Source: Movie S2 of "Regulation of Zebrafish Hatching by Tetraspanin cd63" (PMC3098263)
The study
The authors inject antisense morpholinos into one-cell zebrafish embryos to knock down cd63, a four-span membrane protein associated with intracellular transport, and examine what it does in early development, including in the hatching gland. This gland lies across the yolk surface under the face, and its cells contain intracellular granules.

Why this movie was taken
It is the knockdown member of a pair; Movie S1 shows a wild-type gland filmed the same way. It shows the hatching gland of a living cd63 morphant embryo (London wild-type strain), removed from its chorion and mounted in methylcellulose with tricaine. The morpholino is probably the splice-blocking MO4, used for the data presented; the caption does not name it. Embryo age is not stated for the movie. Single panel, DIC transmitted light, x40 objective, no fluorescent marker, so colours report no molecule. One frame every 5 s, 36 frames, about 3 min. No scale bar or clock is printed.

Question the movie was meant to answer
In hatching gland cells of a cd63 knockdown embryo, what do the intracellular granules look like, how are they arranged, and how do they behave over a few minutes?

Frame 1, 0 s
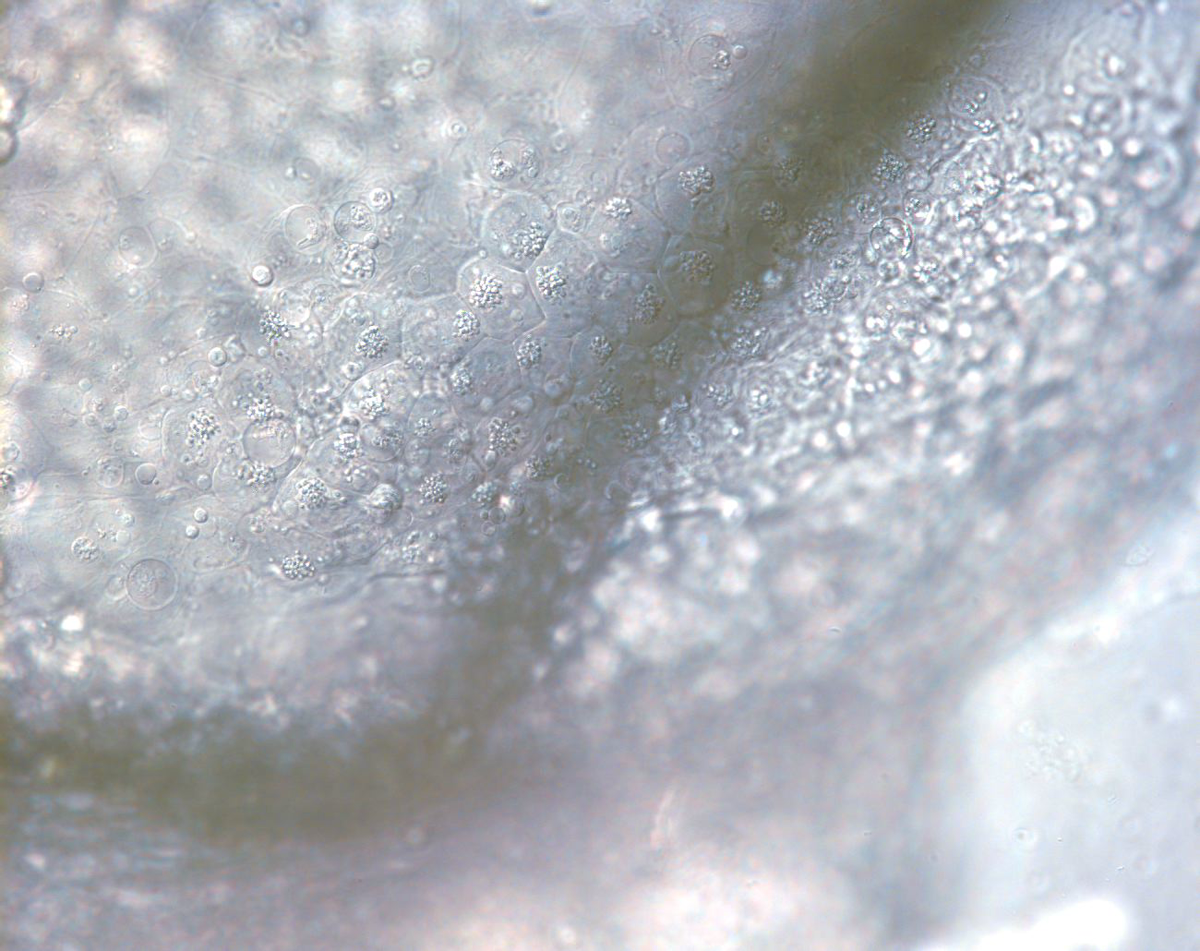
The hatching gland is a sheet of secretory cells over the yolk beneath the face. In zebrafish generally, these cells arise from the anterior prechordal mesendoderm, come to lie deep to the thin enveloping layer [PMC6763433], and pack hatching proteases into large granules. Release of the granules frees the enzymes, which soften the chorion so the embryo can escape. Tetraspanins such as Cd63 organise membrane partners and their trafficking, so the knockdown asks whether granules still form, take up their normal arrangement and move when Cd63 is reduced.

At this moment the morphant gland cells are loaded: refractile granules, resolved by DIC without any label, sit in discrete, compact, rosette-like clusters, so granule formation has not been abolished and at least these cells have not emptied. Where polygonal borders are visible, a cluster often occupies only a small part of the outlined area, leaving much of it granule-poor. That suggests granules gathered at one site, perhaps by the cytoskeleton or at the secretory face, although some borders may belong to the overlying epidermis. Smooth round profiles nearby are probably nuclei or vacuoles.

The wild-type gland filmed the same way also stores its granules in rosettes, so clustering itself is not a sign of Cd63 loss. The difference at this moment is that the morphant granules are finer, roughly one-half to two-thirds of the wild-type size, and their rosettes are smaller. With one embryo of each and no stated age, that could also reflect stage. One frame cannot show whether the granules move.

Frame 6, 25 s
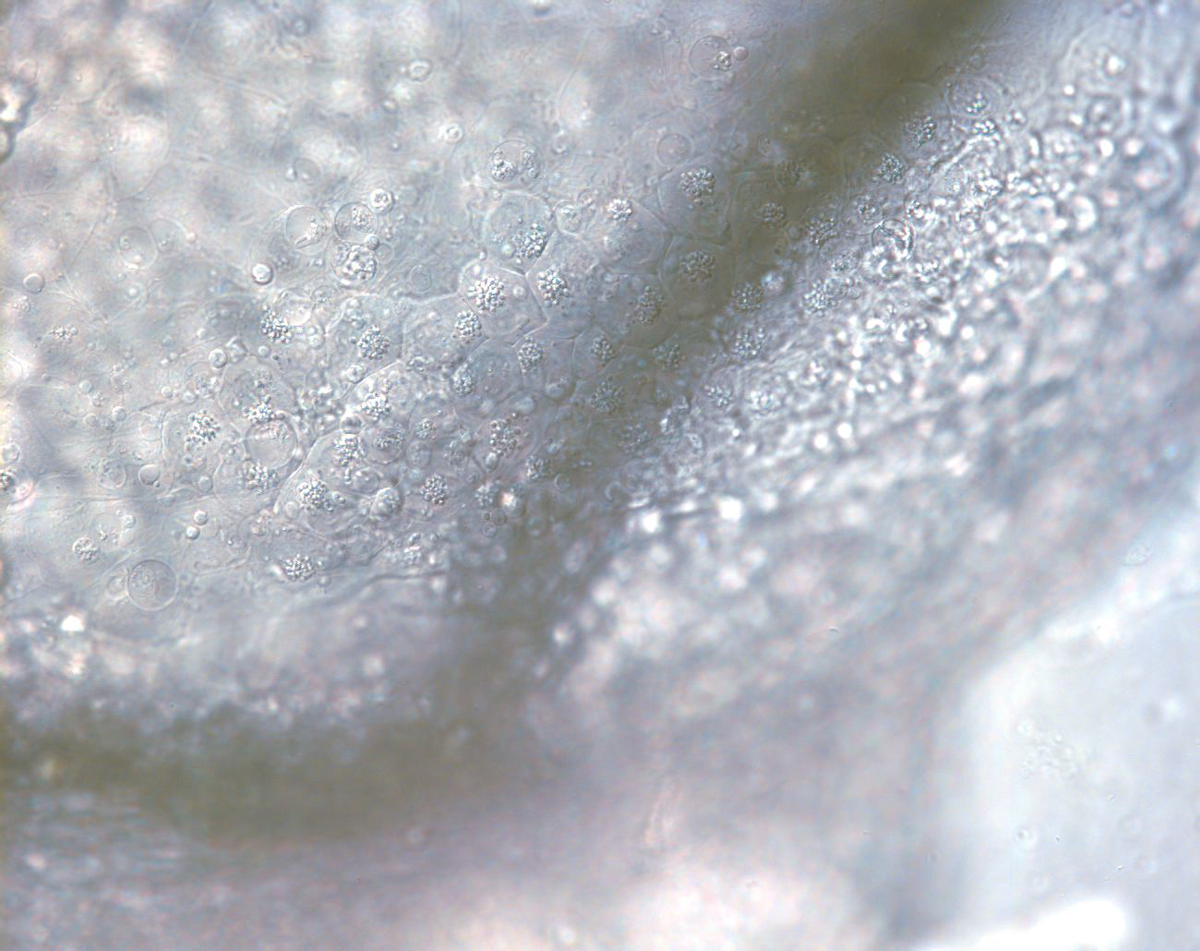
The loaded gland cells hold their granule stores together over these 25 s, but the granules inside each store are not still. The rosette-like clusters that can be followed remain compact and keep their places relative to cell borders and neighbouring round profiles. None visibly scatters, merges with another or empties, so there is no sign of bulk secretion or long-range granule transport. Within a rosette, however, the granules jostle: neighbours change places and the pattern alters from one 5 s frame to the next, while smooth spheres and nucleus-like discs in the same sheet stay almost unchanged. Wild-type rosettes filmed the same way keep the same granule arrangement over this time.

The store therefore behaves like a loosely held group of granules rather than a rigid body. Confined Brownian motion would explain the small, undirected shifts, with tethers or a small cytoplasmic domain keeping the group together; active cytoskeletal jiggling is also possible. Clusters and borders also shift slightly together, in one steady direction, which is slow displacement of the embryo or its mount, not a heartbeat and not granule traffic. The brightening of refractile bodies in the adjoining crowded tissue fits a small focus change and does not indicate release.

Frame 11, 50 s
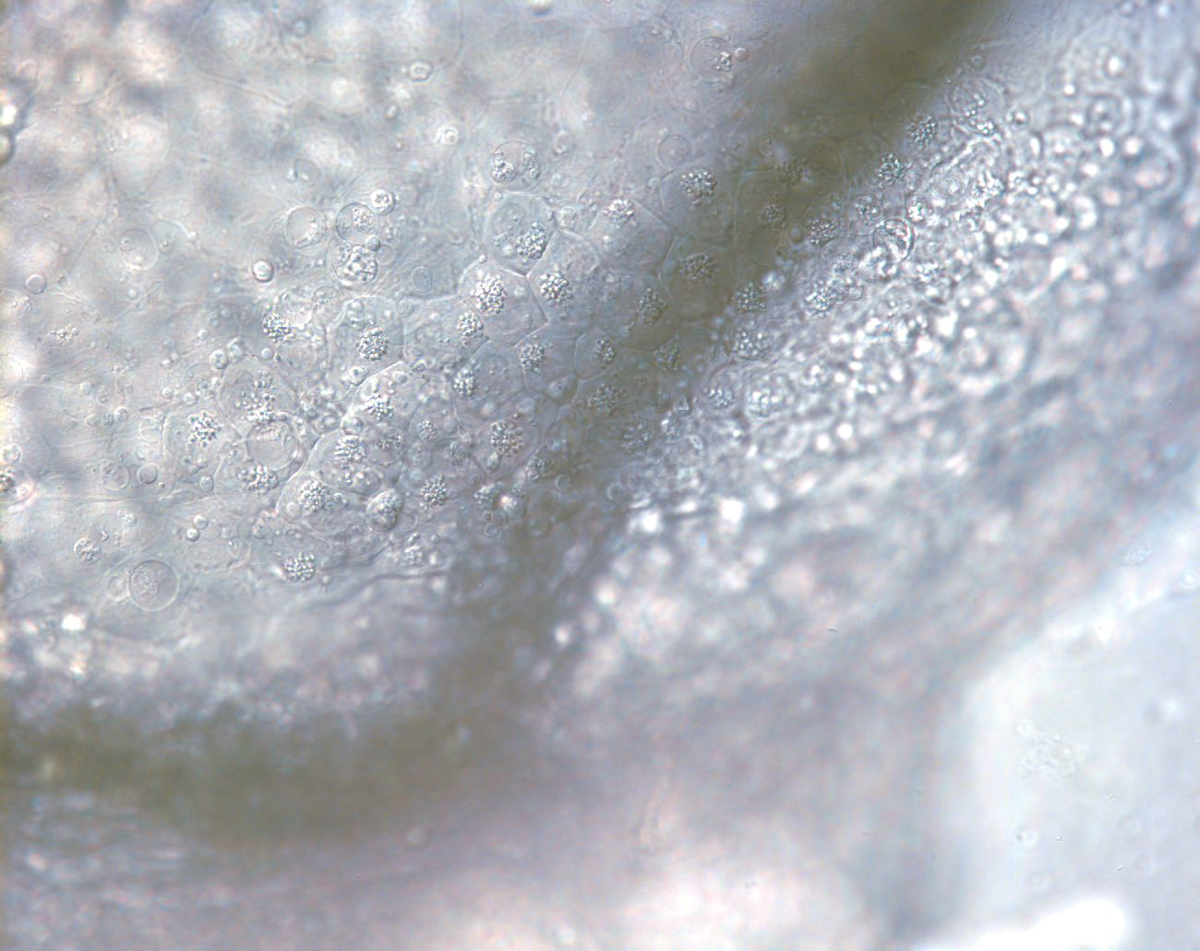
The gland cells still hold their granules in compact clusters at 50 s, with the granules jostling inside them as before, and no cluster visibly disperses, fuses with a neighbour or empties. In other cells, motor-driven vesicles often travel about a micrometre per second. Sustained transport at that speed would carry granules across much of a cell in 25 s, yet the granule-poor cytoplasm does not fill. This argues against ongoing long-range redistribution; the motion is short-range shuffling, usually much less than one granule spacing in 15 s.

Within several polygonal outlines the cluster sits off-centre, towards different sides in neighbouring cells, so there is no obvious shared direction in the plane of the sheet. In one large, rounded outline the cluster lies beside a finely textured disc that is probably the nucleus, which suggests that this outline at least belongs to a gland cell and that the nucleus takes up part of the granule-poor area. Each cell probably positions its store locally. Polarity towards the secretory surface would lie along the viewing axis and cannot be judged here.

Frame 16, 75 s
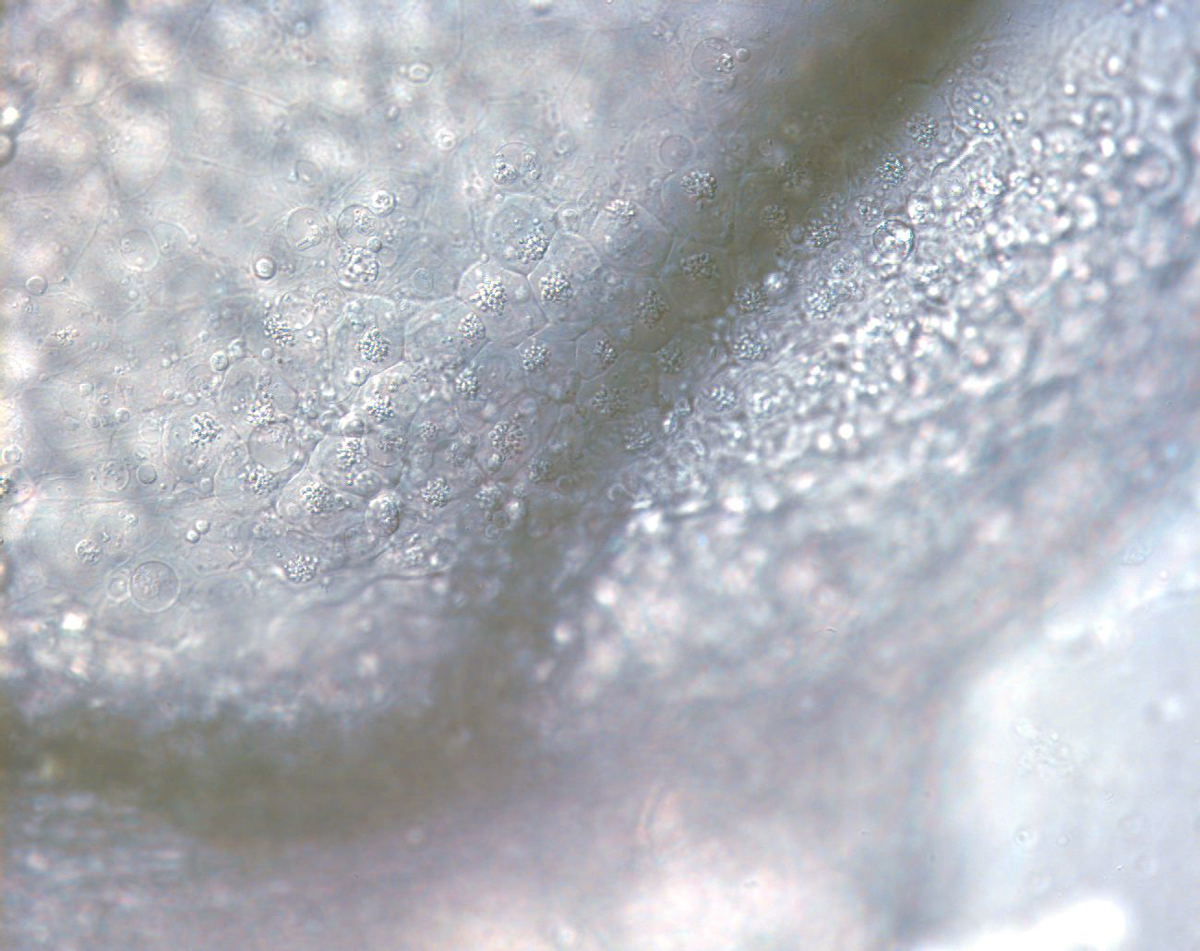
The morphant gland cells are still storing granules rather than releasing them. Through 75 s, each cluster that can be followed keeps its place within its cell outline, and its granules stay separate even as they rearrange. None visibly coalesces into a larger vacuole, as might be expected if granules were fusing with one another during massive secretion, although the release of single granules could be missed.

Loose micrometre-sized particles in a water-like fluid would diffuse roughly ten micrometres in this time, enough to disperse these rosettes. The granules are therefore restrained but not immobilised, probably by flexible tethers, a surrounding compartment or viscous, crowded cytoplasm; the movie cannot tell which. A refractile particle just outside one rosette, probably a single granule, drifts outward by about one granule spacing between 50 and 75 s, as expected if granules outside the pack have more freedom.

Similar rosettes continue across the shaded band into the edge of the crowded tissue, so clustering is shared by many cells rather than peculiar to a few. A rosette that becomes clearer near the band reflects a slight focus change, not new granule assembly.

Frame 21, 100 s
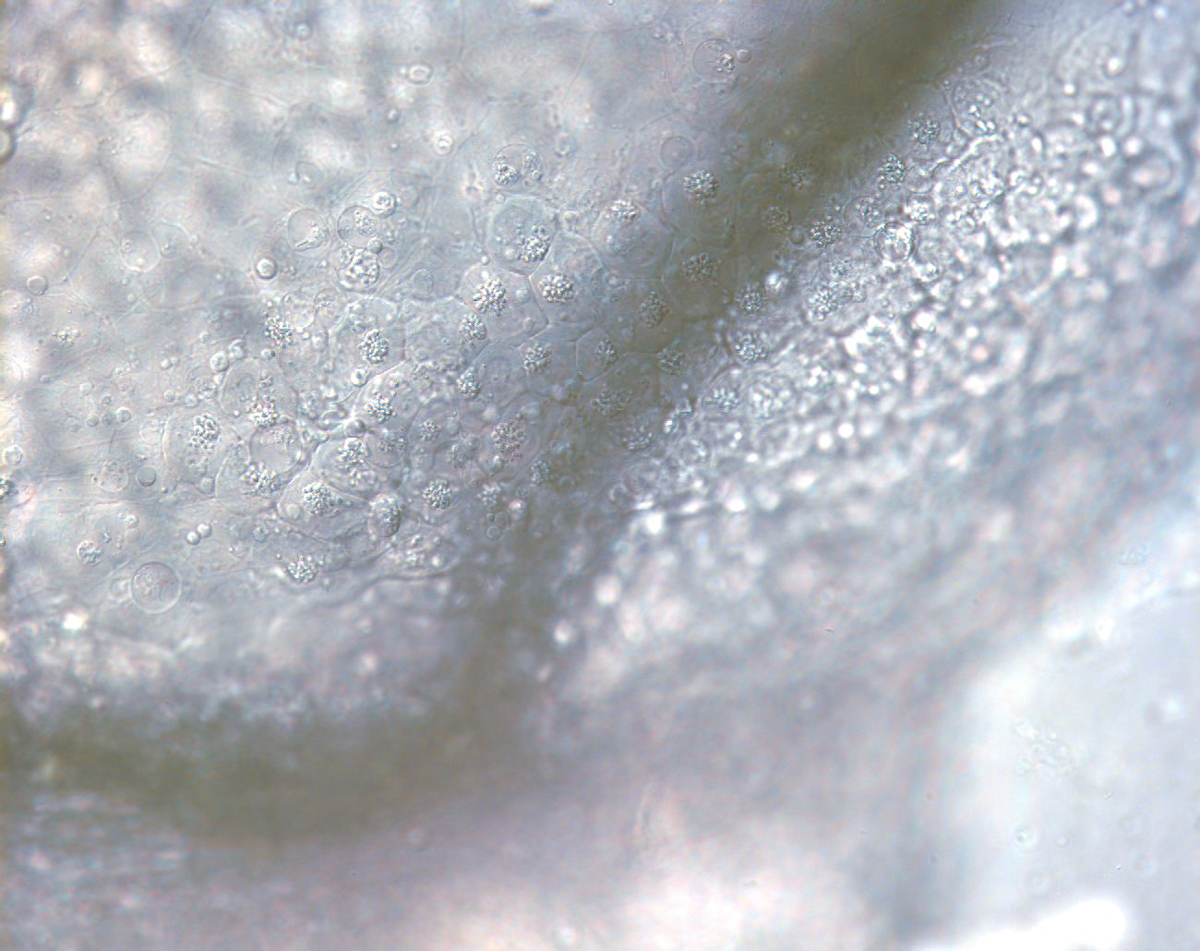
The morphant gland cells continue to retain their granule stores, and continue to shuffle the granules inside them, at an unchanged pace. Each rosette that can be followed keeps a compact outline and its place beside the same borders and round profiles, with no sign of scattering, merging or emptying. In the large rounded cell, two granules now stand clear of the top of the cluster, near the nucleus-like disc, so granules at the edge can loosen from the pack without leaving the neighbourhood. Several rosettes near the shaded band look crisper while the adjoining tissue changes contrast, which fits a further slight focus change rather than granule assembly or release.

Retention cannot separate cells that are simply waiting for a hatching stimulus from cells unable to secrete. In other work prolactin induced secretion from these cells ex vivo and dopamine blocked it [PMC5412296], so 100 s without release is not in itself evidence of a secretion defect. The more telling feature is the internal mobility: wild-type rosettes filmed the same way stay almost frozen over the same time. Weaker tethering, smaller granules or a difference in embryo age could all produce that. The earlier speed and diffusion arguments are only rough, because no scale bar fixes granule or cell size.

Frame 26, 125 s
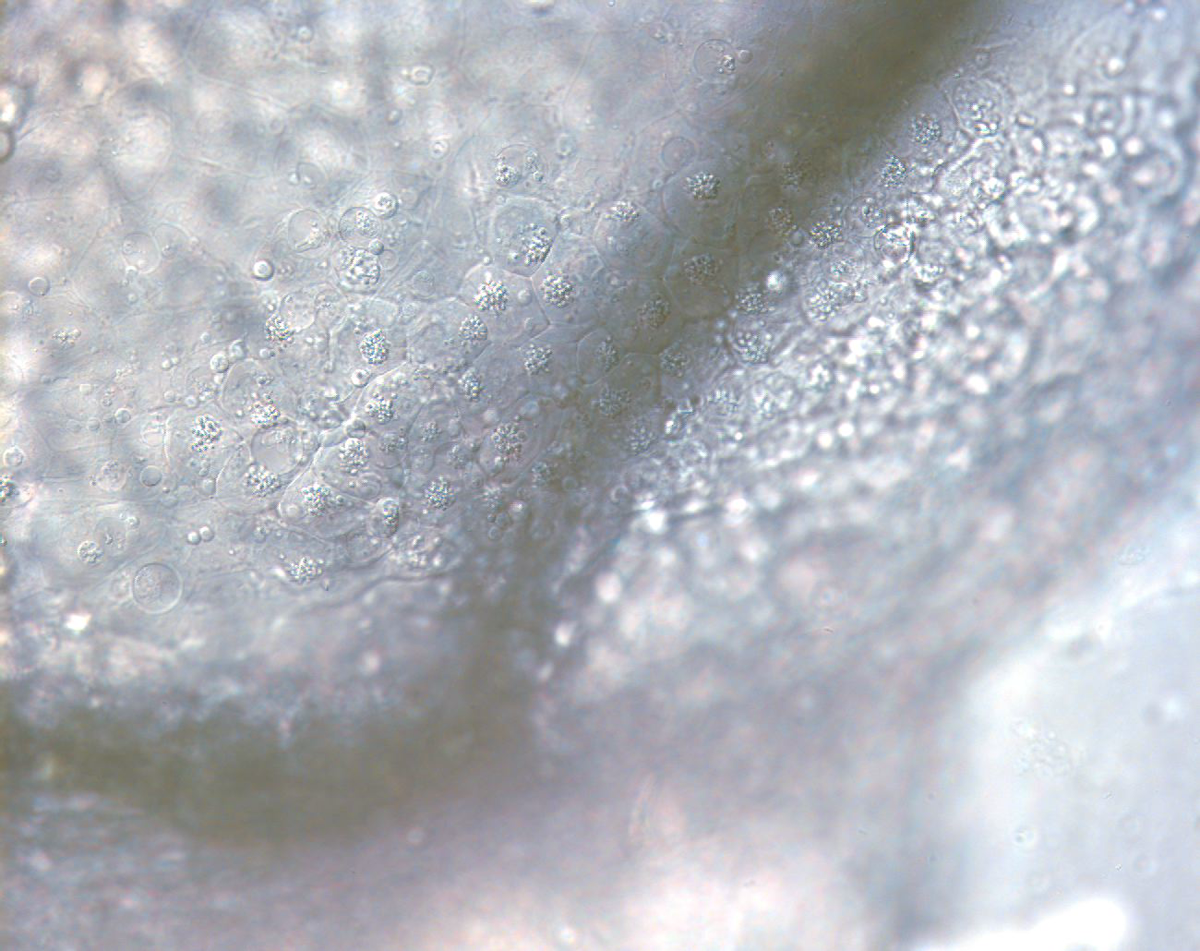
The morphant gland cells keep their granules gathered and stored through 125 s. The rosettes that can be followed stay beside the same borders and round profiles while their granules go on exchanging places, and the cell outlines around them neither shrink nor change their contacts. Bulk secretion would probably empty the rosettes and might also reshape these cells, so the unchanged outlines add modest evidence against it.

At the edge of the crowded tissue, a slight focus change makes a few granule-filled outlines clearer, including one beside the far end of the shaded band. Some of the crowded, refractile material there may therefore be gland cells seen at another depth or angle, rather than a separate tissue. Granules seem to fill more of some of these outlines, but tilt and overlap could produce that, so it is not firm evidence of cells with a different granule arrangement.

The knockdown may also be incomplete: a splice-blocking morpholino spares existing protein and any maternal mature mRNA, so residual Cd63 could support some granule formation.

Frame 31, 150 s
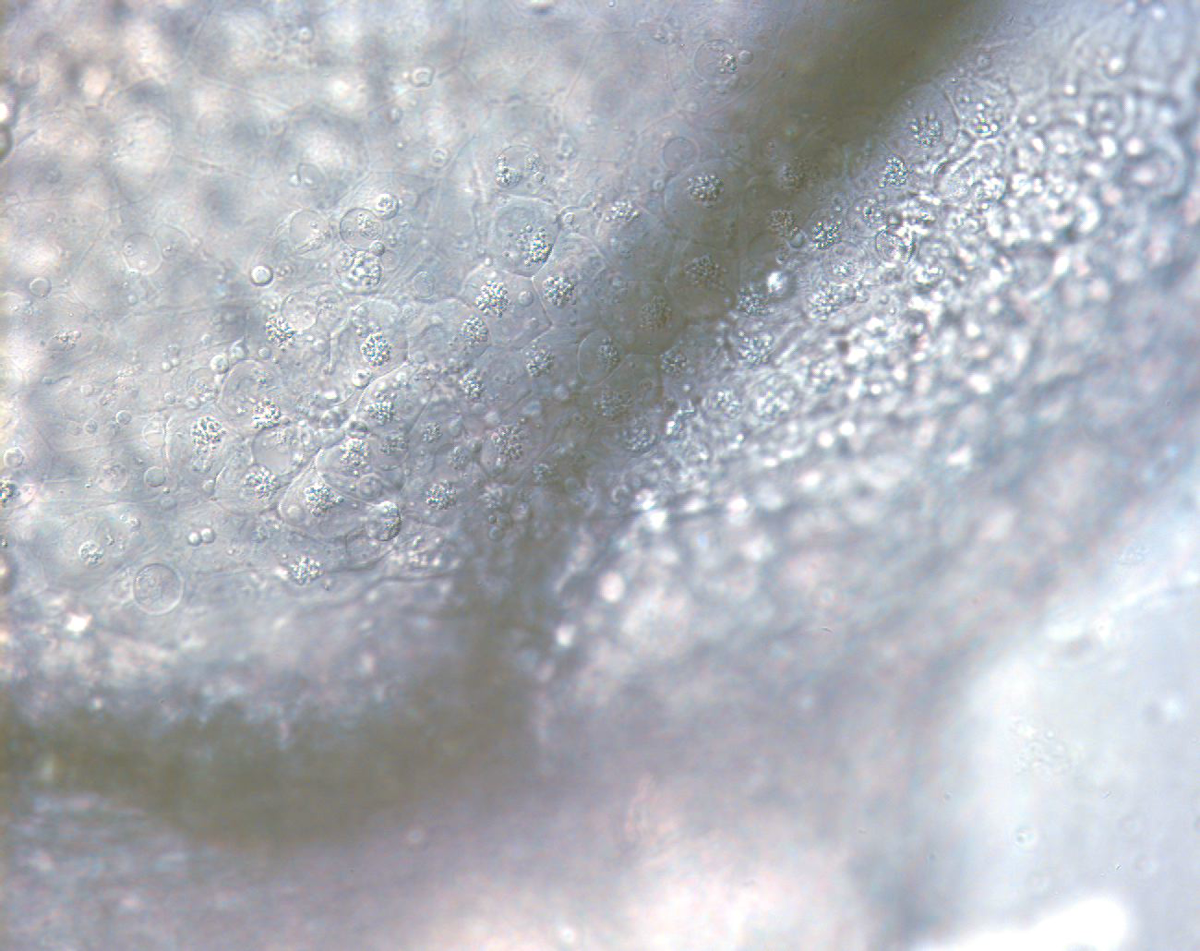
The morphant gland cells still show neither bulk granule release nor long-range redistribution at 150 s. The rosettes that can be followed remain compact beside the same borders and round profiles. Several near the shaded band look crisper, while borders in the main sheet and a granule-filled outline at the far end of the band have become less distinct. Such opposite changes in neighbouring cells fit a small focus shift across a curved sheet, not one cell gaining granules as another loses them.

The focus shift is slow and can bring different granules of a thick store into view, so it contributes to the changing pattern inside rosettes. It is unlikely to explain all of it: edge granules shift sideways between successive frames, and the pattern changes just as fast in each interval, whereas spheres and nuclei in the same sheet barely change. The granules are therefore jostling as well as being resolved at varying depth.

The lack of release may partly reflect the preparation: tricaine blocks voltage-gated sodium channels, and MS-222 is listed among nervous-system modulators reported to affect fish hatching [PMC5412296]. Lack of secretion therefore remains a weak test of Cd63 function, whereas the size and mobility of the clustered granules are the clearer observations to compare with wild type.

